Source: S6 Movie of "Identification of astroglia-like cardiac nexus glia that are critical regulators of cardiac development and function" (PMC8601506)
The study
The authors study cells in the zebrafish heart that express gfap, a gene typical of astroglia. They remove these cells by laser, drug or mutation and record the beating heart in living larvae.

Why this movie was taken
It belongs to a set in which gfap+ cells were laser-ablated in one region of the heart (outflow tract, ventricle or atrium). Here the target was the atrium, in an otherwise wild-type larva. According to the methods, Tg(gfap:nucGFP) larvae (GFP in nuclei of gfap+ cells) were ablated at 5 days postfertilization and filmed at 6 days, without anaesthetic, in 0.8% low-melting agar with the heart against the cover glass. The ablation itself is not filmed. Single grey bright-field view; no fluorescent marker is shown. Captured at 30 frames per second; the methods give 1-minute recordings. The file has 3601 frames, only about 447 distinct, so its playback timing is uncertain. No clock, scale bar or labels are visible in the supplied frames, and no chamber is marked.

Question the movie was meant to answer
How does the heart beat, in rate and regularity, after gfap+ cells in the atrium are ablated?

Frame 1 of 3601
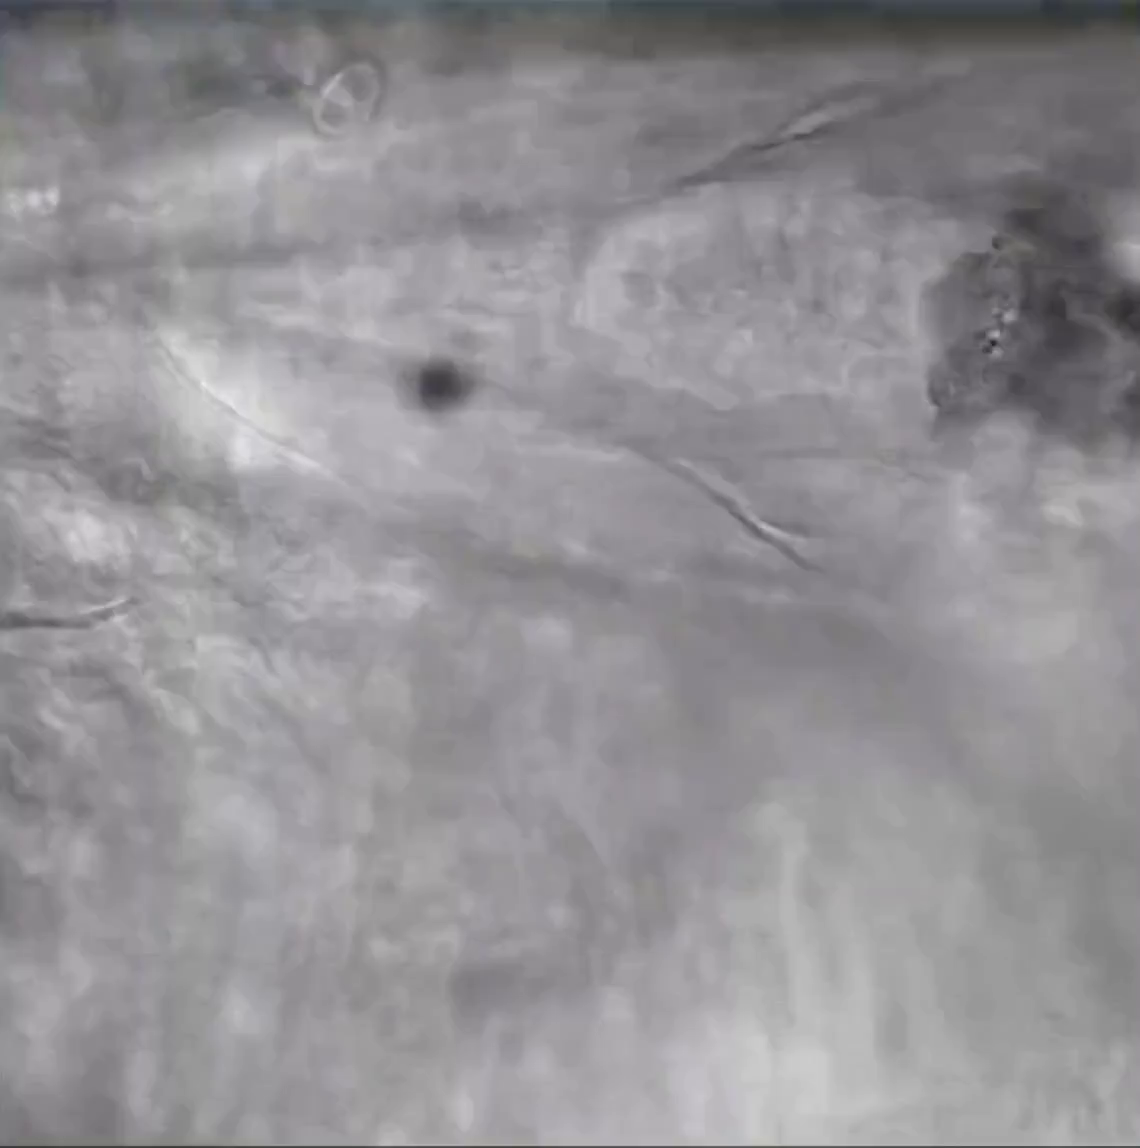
This is the two-chambered heart of a living 6-day zebrafish larva, in which venous blood enters the atrium, passes through the atrioventricular valve to the ventricle and leaves through the outflow tract. From other work, pacemaker cardiomyocytes at the venous entrance start each beat; the impulse spreads through the atrium by gap junctions, pauses at the atrioventricular canal, then activates the ventricle. Autonomic nerves are known to tune that rhythm, and gfap+ astroglia-like cells may help regulate it. Here those cells were ablated in the atrium a day earlier, so the beat tests whether their loss alters rate or regularity while the myocardium is still working. Laser damage to neighbouring atrial or pacemaker cells is an alternative cause that this movie alone cannot exclude.

The heart is probably the rounded, finely textured body with a distinct border, lying beneath the translucent ventral body wall; its mottled interior would fit trabeculated ventricular muscle, though no chamber is marked. The dense, granular tissue abutting it is probably pigmented, perhaps melanophores. The tissue appears structurally intact, but one frame cannot tell whether the chamber is filling or contracting, and the ablated cells, unlabelled here, cannot be seen. Rhythm must be read from wall movement in later frames.

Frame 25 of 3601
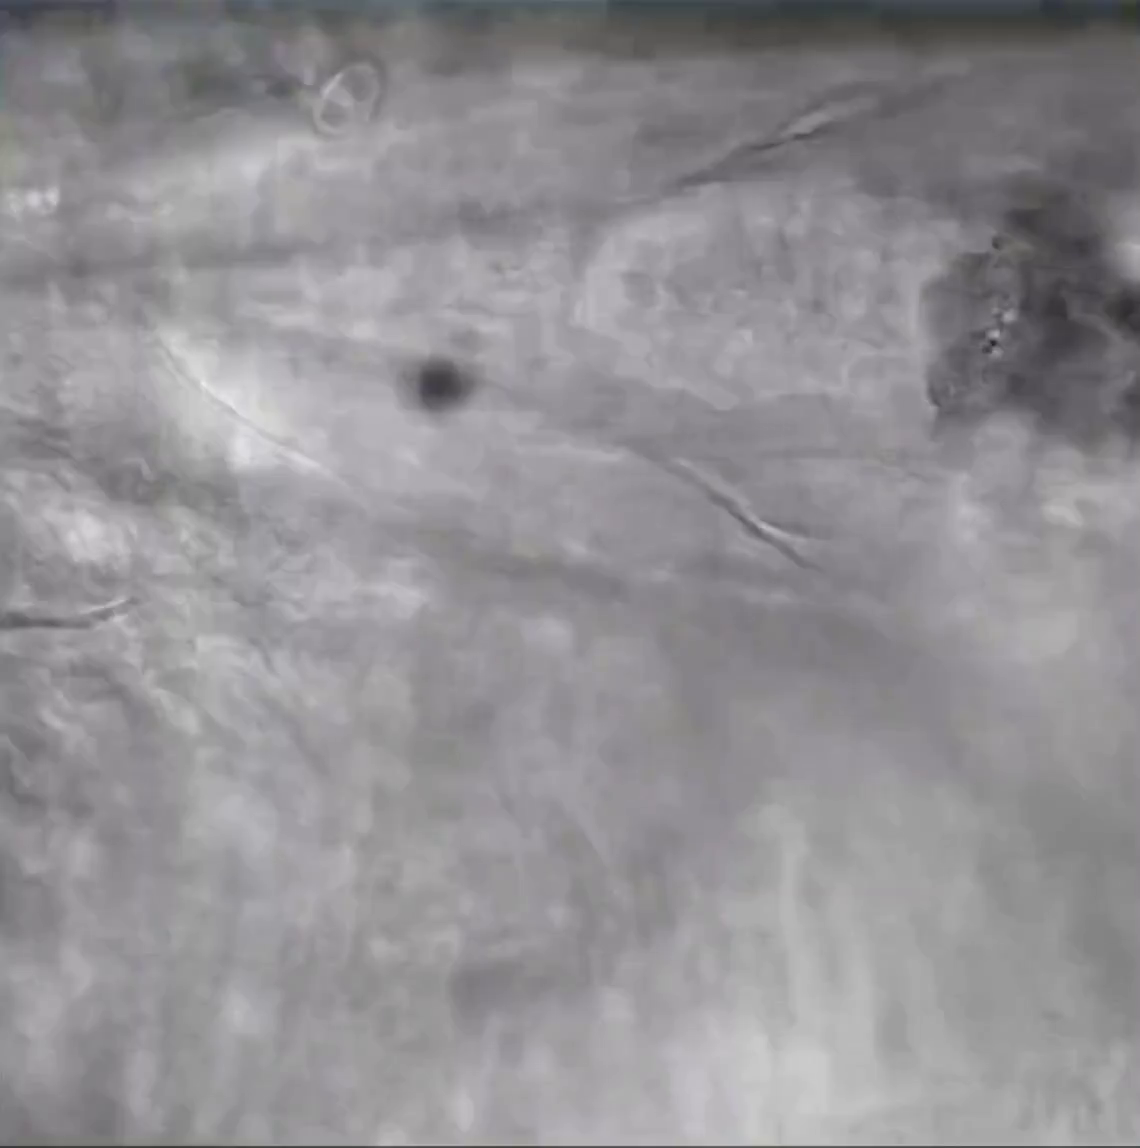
No heart movement can be judged over this interval, because the file essentially holds one moment of the heart's cycle: the opening picture is repeated and the chamber wall, interior and surrounding folds stay in place together. The faint changes in shading and fold detail follow no wall movement, so I would not read them as a beat tugging on the body wall.

This is neither arrest nor evidence against the rounded, textured body being the heart. Zebrafish larval hearts in other work beat about two to three times per second (120–180 beats per minute, PMC8533103), so a living chamber seen in real time for even half a second would normally change shape, unless sampling happened to catch the same phase. If the pacemaker cells are firing and the myocardium is shortening, this stretch could not show it. Rate and regularity after atrial gfap+ cell loss therefore remain open.

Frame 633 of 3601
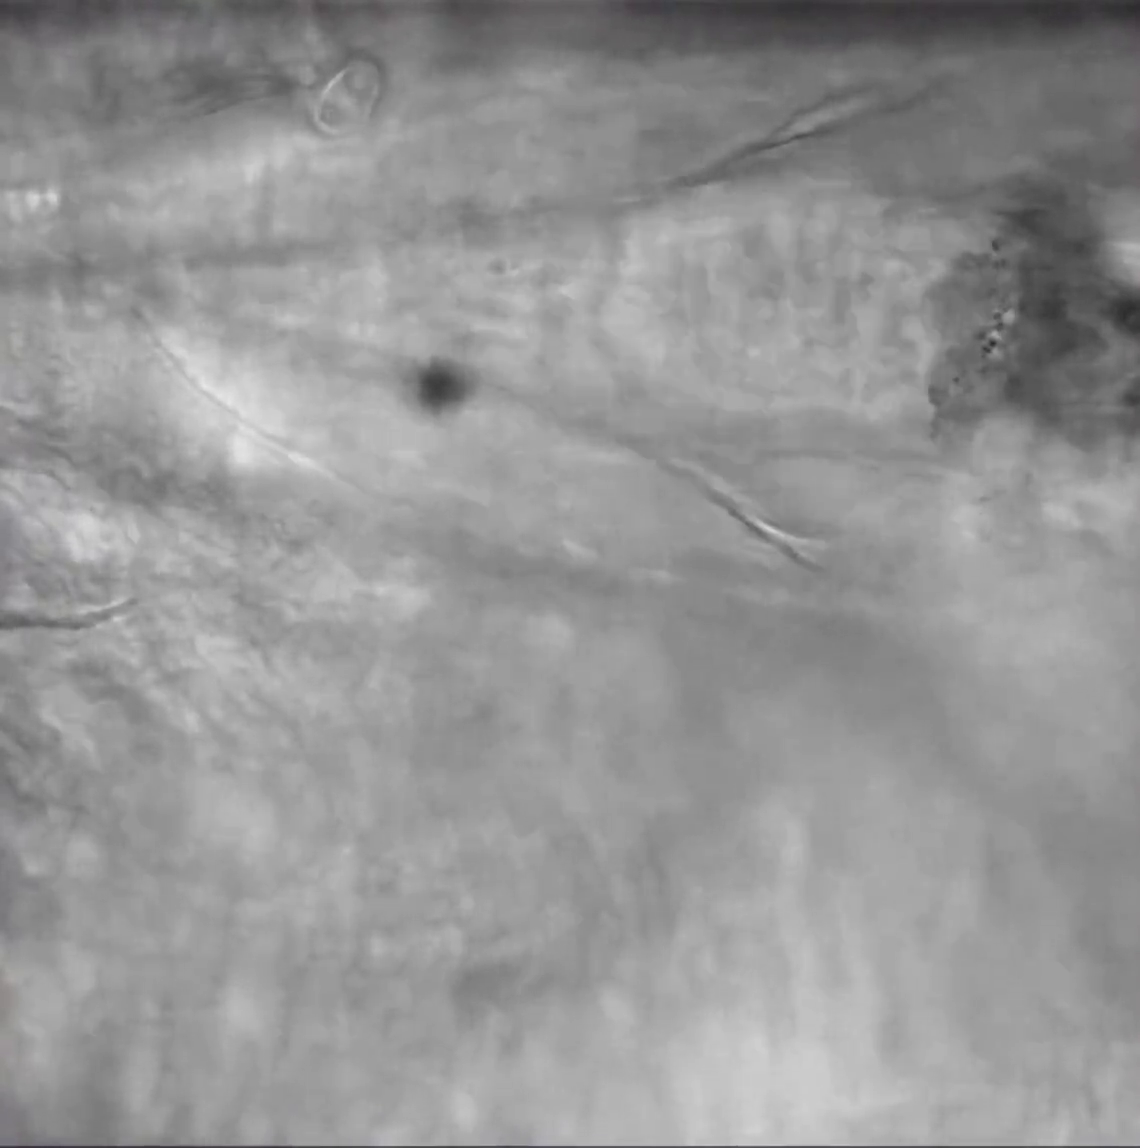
The heart is beating and ejecting: the rounded chamber fills, then contracts again in the cycle leading up to this frame. As it fills, its blunt end advances, its lower wall bulges toward the oblique fold and its interior darkens, as blood entering the lumen would do; as it empties it brightens, and the tissue in the narrow space beyond the blunt end darkens in its turn, about 0.4 of a cycle later. Blood passing from the chamber into an outflow tract would produce that order, so this is probably the ventricle, and its coarse ridges are probably trabeculae. The neighbouring fold and pigmented tissue hardly move, so the work is myocardial, not whole-body.

Calcium entering the cardiomyocytes with each impulse drives shortening in other work (PMC8771564), and its removal lets blood stretch the wall again.

The beat has recurred at one steady frequency since shortly after frame 25, about 22.8 file frames per cycle, or 158 per minute if the file spans one minute. Pumping therefore persists after atrial gfap+ cell ablation, with no sustained pause; small interval changes are lost at about three images per beat, and without a visible atrium coupling cannot be tested.

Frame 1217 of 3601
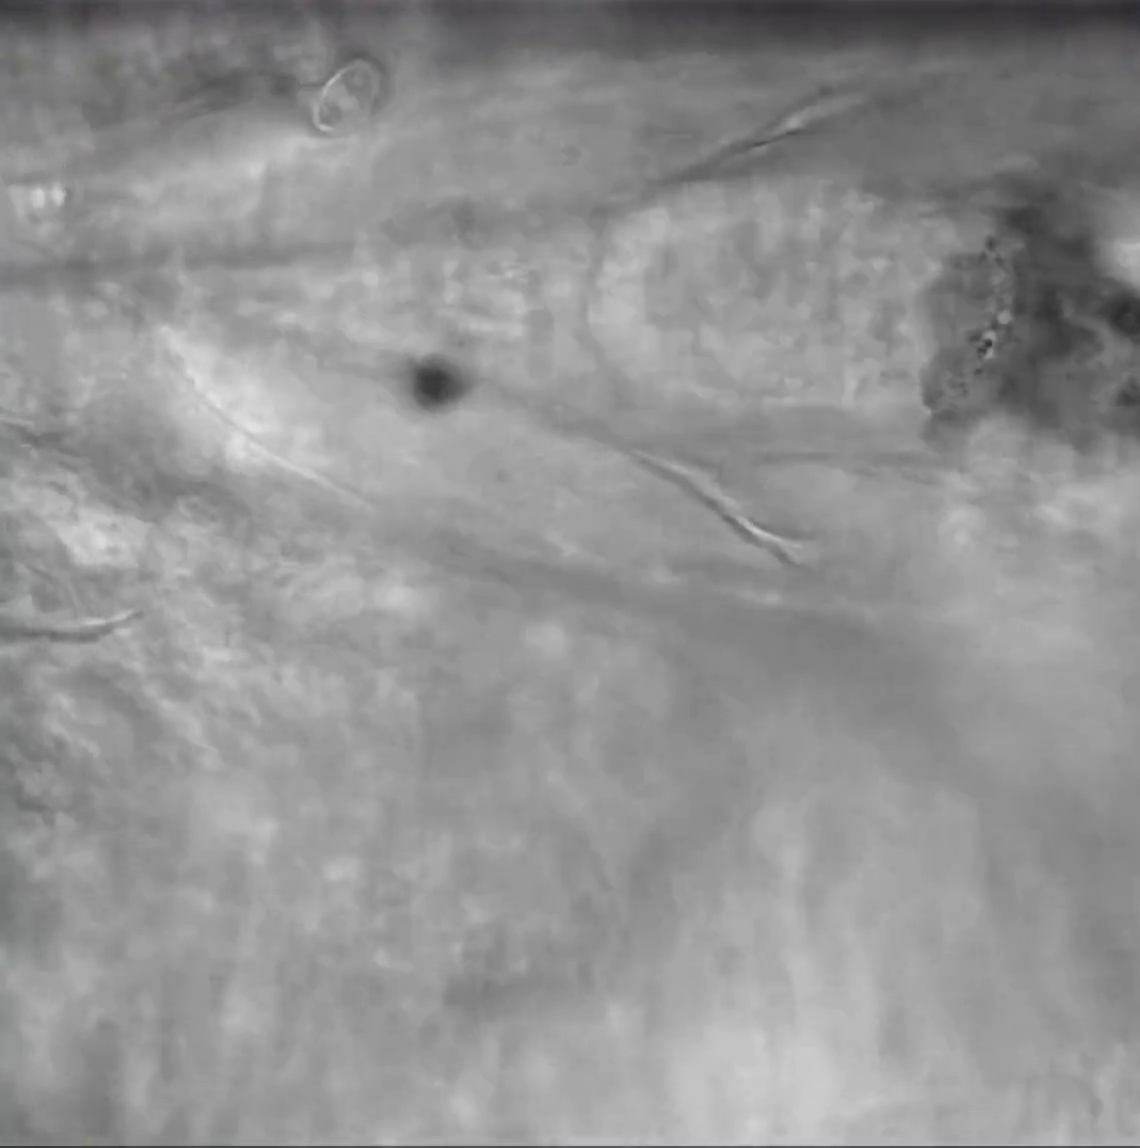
The heart is still pumping, and the ventricle-like chamber fills, empties part-way, then narrows again in the cycle before this frame, with no sign of a stretched, stalled chamber.

The larva itself has begun to jolt. Early in this cycle the chamber, pigmented tissue and folds all shift together and the oblique fold blurs, then they ease back over the following file frames; similar jolts came around frames 911 and 1009. A beat would not carry the pigment and the body wall with it, so skeletal muscle twitches in the unanaesthetized larva are the likelier cause.

The coarse interior stands out when the chamber is filled and as contraction begins, and softens once it has emptied. I read it as trabecular ridges spread by blood, though blood cells in the lumen could contribute.

The rate is still near 158 beats per minute if the file spans one minute. Shortly before this cycle, two fillings seem to be missing, leaving gaps about twice the normal interval. Each gap contains a repeated picture, so a lost image explains them better than a skipped beat, although a skip cannot be formally excluded.

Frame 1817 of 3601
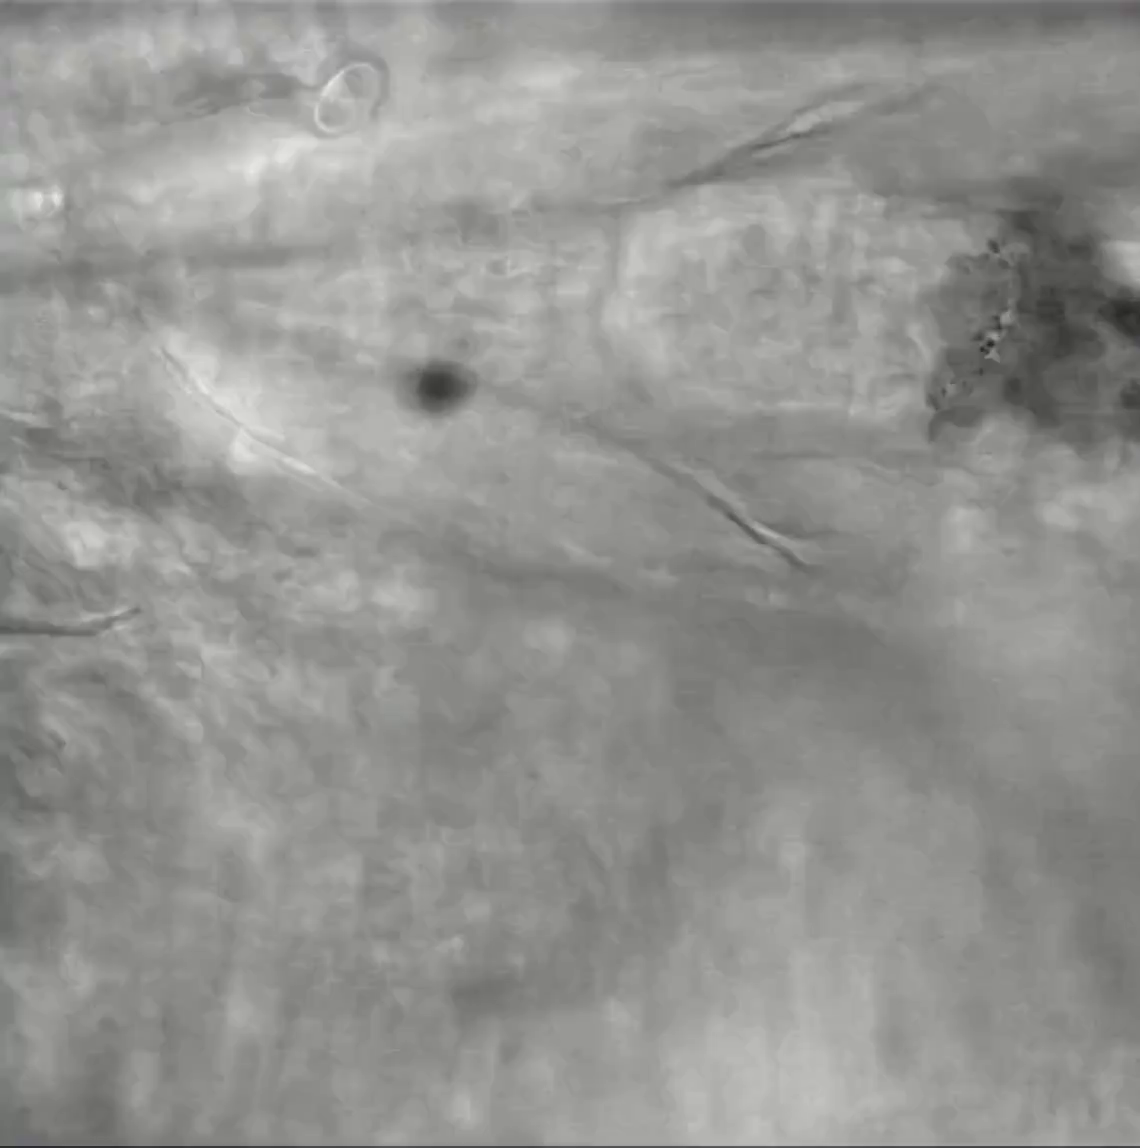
The heart is still pumping about halfway through the file, and its chamber completes another filling and emptying. The wall expands quickly as the blunt end advances and the interior opens into coarse ridges; most of that advance is then promptly reversed, and the wall draws in a little further.

If this is the ventricle, the abrupt filling probably reflects blood pushed in by atrial contraction, reported to be the main determinant of ventricular filling in zebrafish (PMC8771564). That would imply the ablated atrium still conducts and contracts, but no atrium is clear enough here to confirm it. The tissue beyond the blunt end continues to darken in the other half of the cycle, fitting ejection into the outflow tract.

After its last jolt near frame 1191 the larva has lain still, and the heart has kept an even rate, about 22.9 file frames per beat, or 157 per minute if the file spans one minute. That is within about one beat per minute of the rate before the jolts, so those movements left no lasting change in rate. The end wall sits slightly farther back than at frame 1217, more likely from beat phase or larval drift than from stronger contraction.

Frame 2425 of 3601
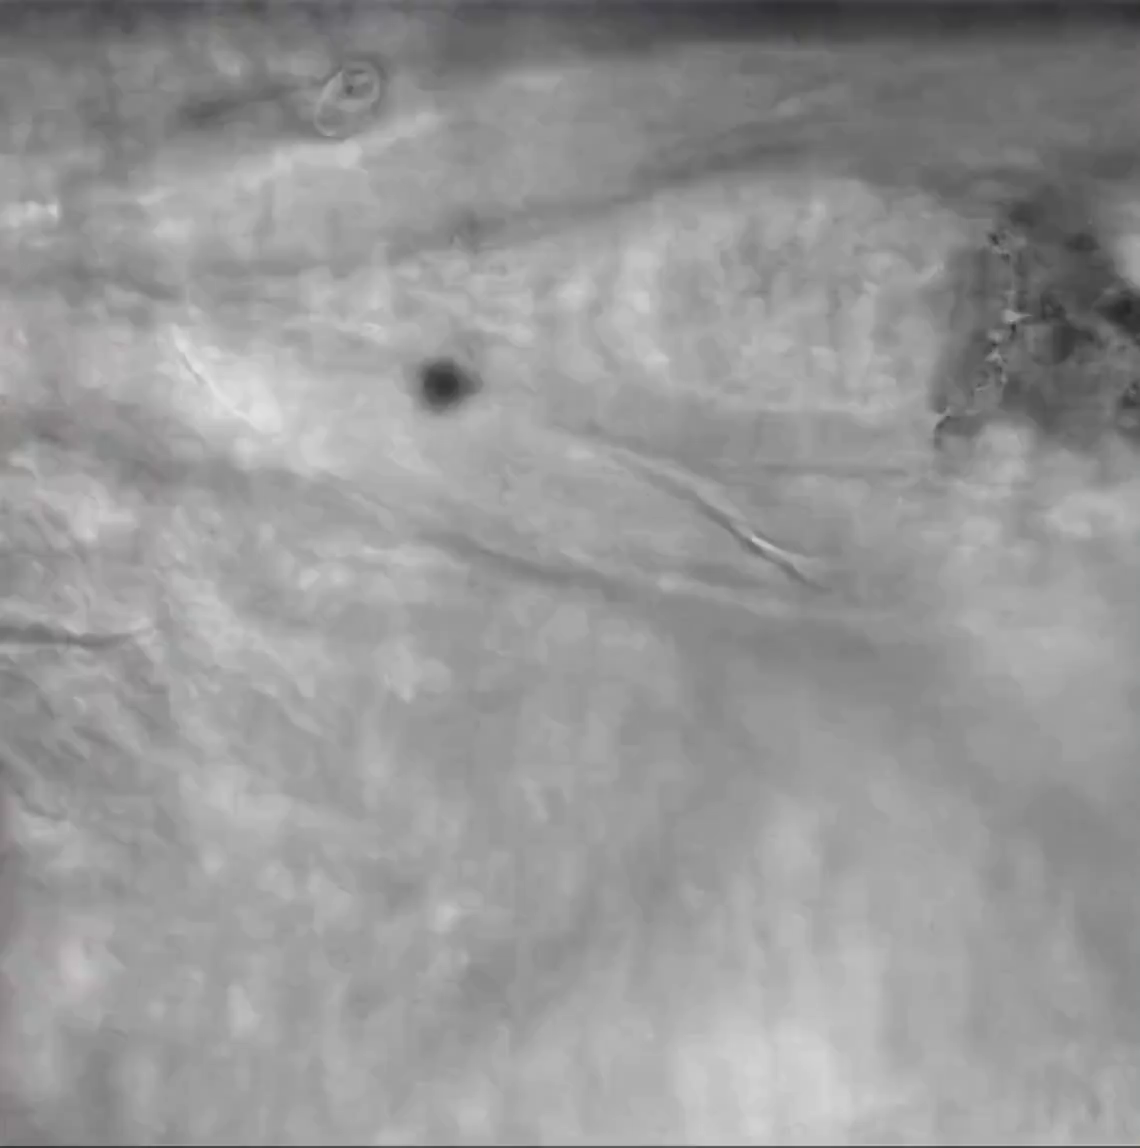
The ventricle-like chamber still fills and empties two-thirds of the way through the file, so its cardiomyocytes are still being excited, shortening and relaxing while the larva moves repeatedly. The blunt end advances and the lower wall swells toward the oblique fold, then both draw back. The emptied chamber is close to its size at frame 1817, giving no sign of progressive dilation or failing contraction.

Since about frame 2031 the larva has jolted at least five times, strongly enough near frame 2360 to carry the body wall by roughly a twentieth of the field. As the chamber empties here, the upper fold loses its sharp edge and the lower one looks longer, another passage through the focal plane. Trunk or jaw muscles are probably twitching; the heart is displaced with them but does not stop.

The filled chamber appears twice because one picture is repeated, so its stay at full size is not a held diastole. A gap of about two beats after frame 1961 also contains repeated pictures, and the frame that follows catches a chamber already emptying from a filling that was not shown. A sustained rate after atrial gfap+ cell ablation is supported; beat-to-beat regularity during these movements is not resolved.

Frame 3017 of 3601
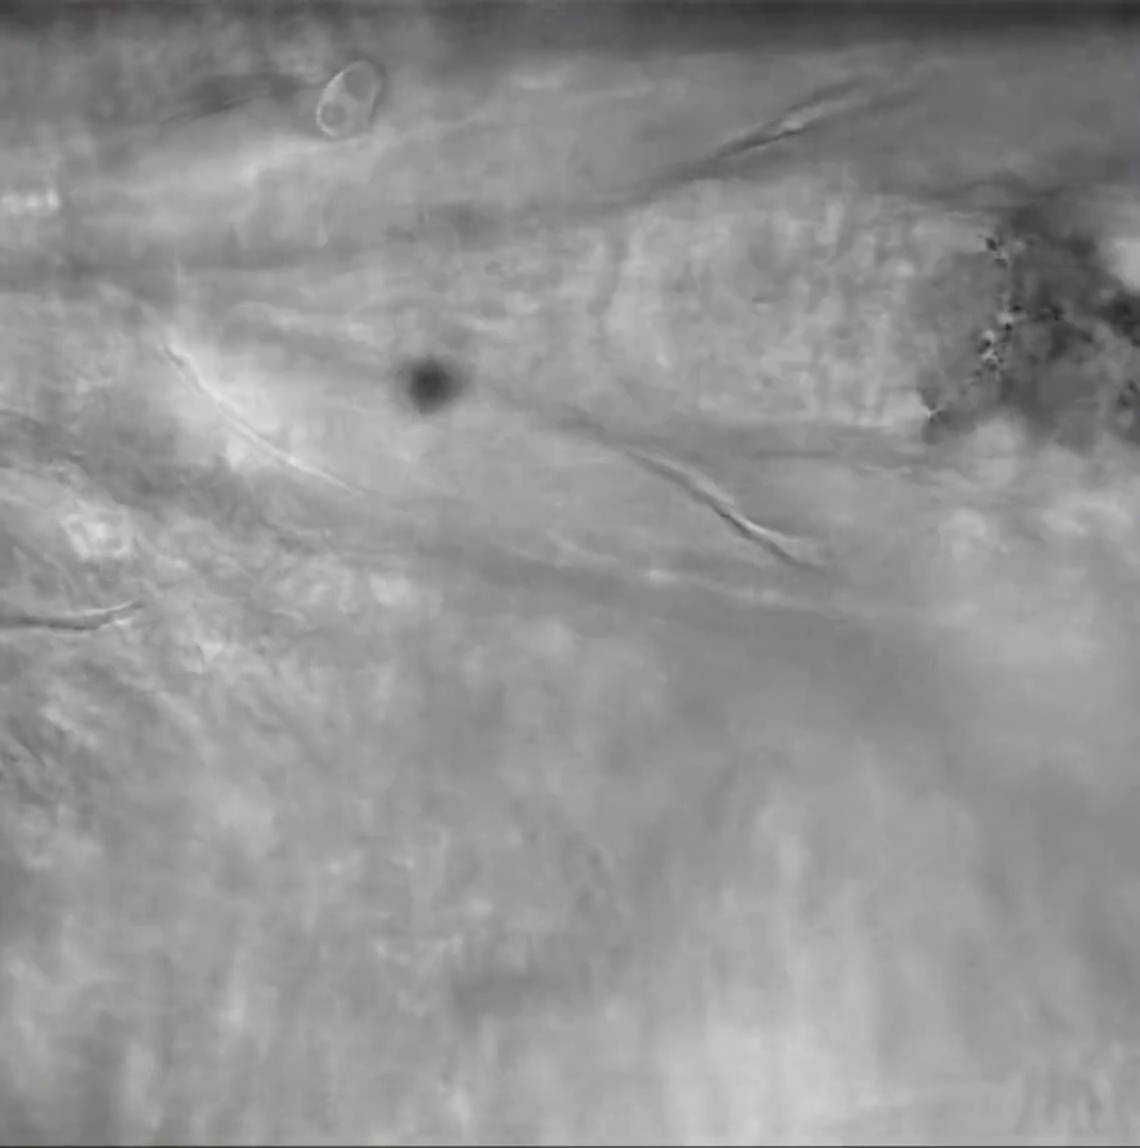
The heart is still being paced and is emptying its chamber late in the file, and it now beats slightly faster. The larva jolted hardest between about frames 2479 and 2570 and last near frame 2759; since then the tissue has been easing back, and the chamber has cycled about every 22 file frames, near 164–166 beats per minute if the file spans one minute, against 157–158 before the long run of movements. Arousal with sympathetic drive, or vagal withdrawal, could raise the pacemaker rate this much, but uneven playback timing could mimic so small a rise.

In this cycle the wall goes from a drawn-in shape to its farthest blunt-end advance within about 6 file frames, then retracts over the next 15. The upper fold is sharp again, so its loss at frame 2425 was a passing movement through focus, not tissue injury.

The interior looks smooth as the wall reaches full advance and coarsest just as the end starts to draw back, probably because rapid filling blurs the ridges and they sharpen when the wall slows and turns. One cycle is slightly shorter than this stretch, so the chamber need not finish at its starting shape; that mismatch is not evidence of irregular beating after atrial gfap+ cell ablation.

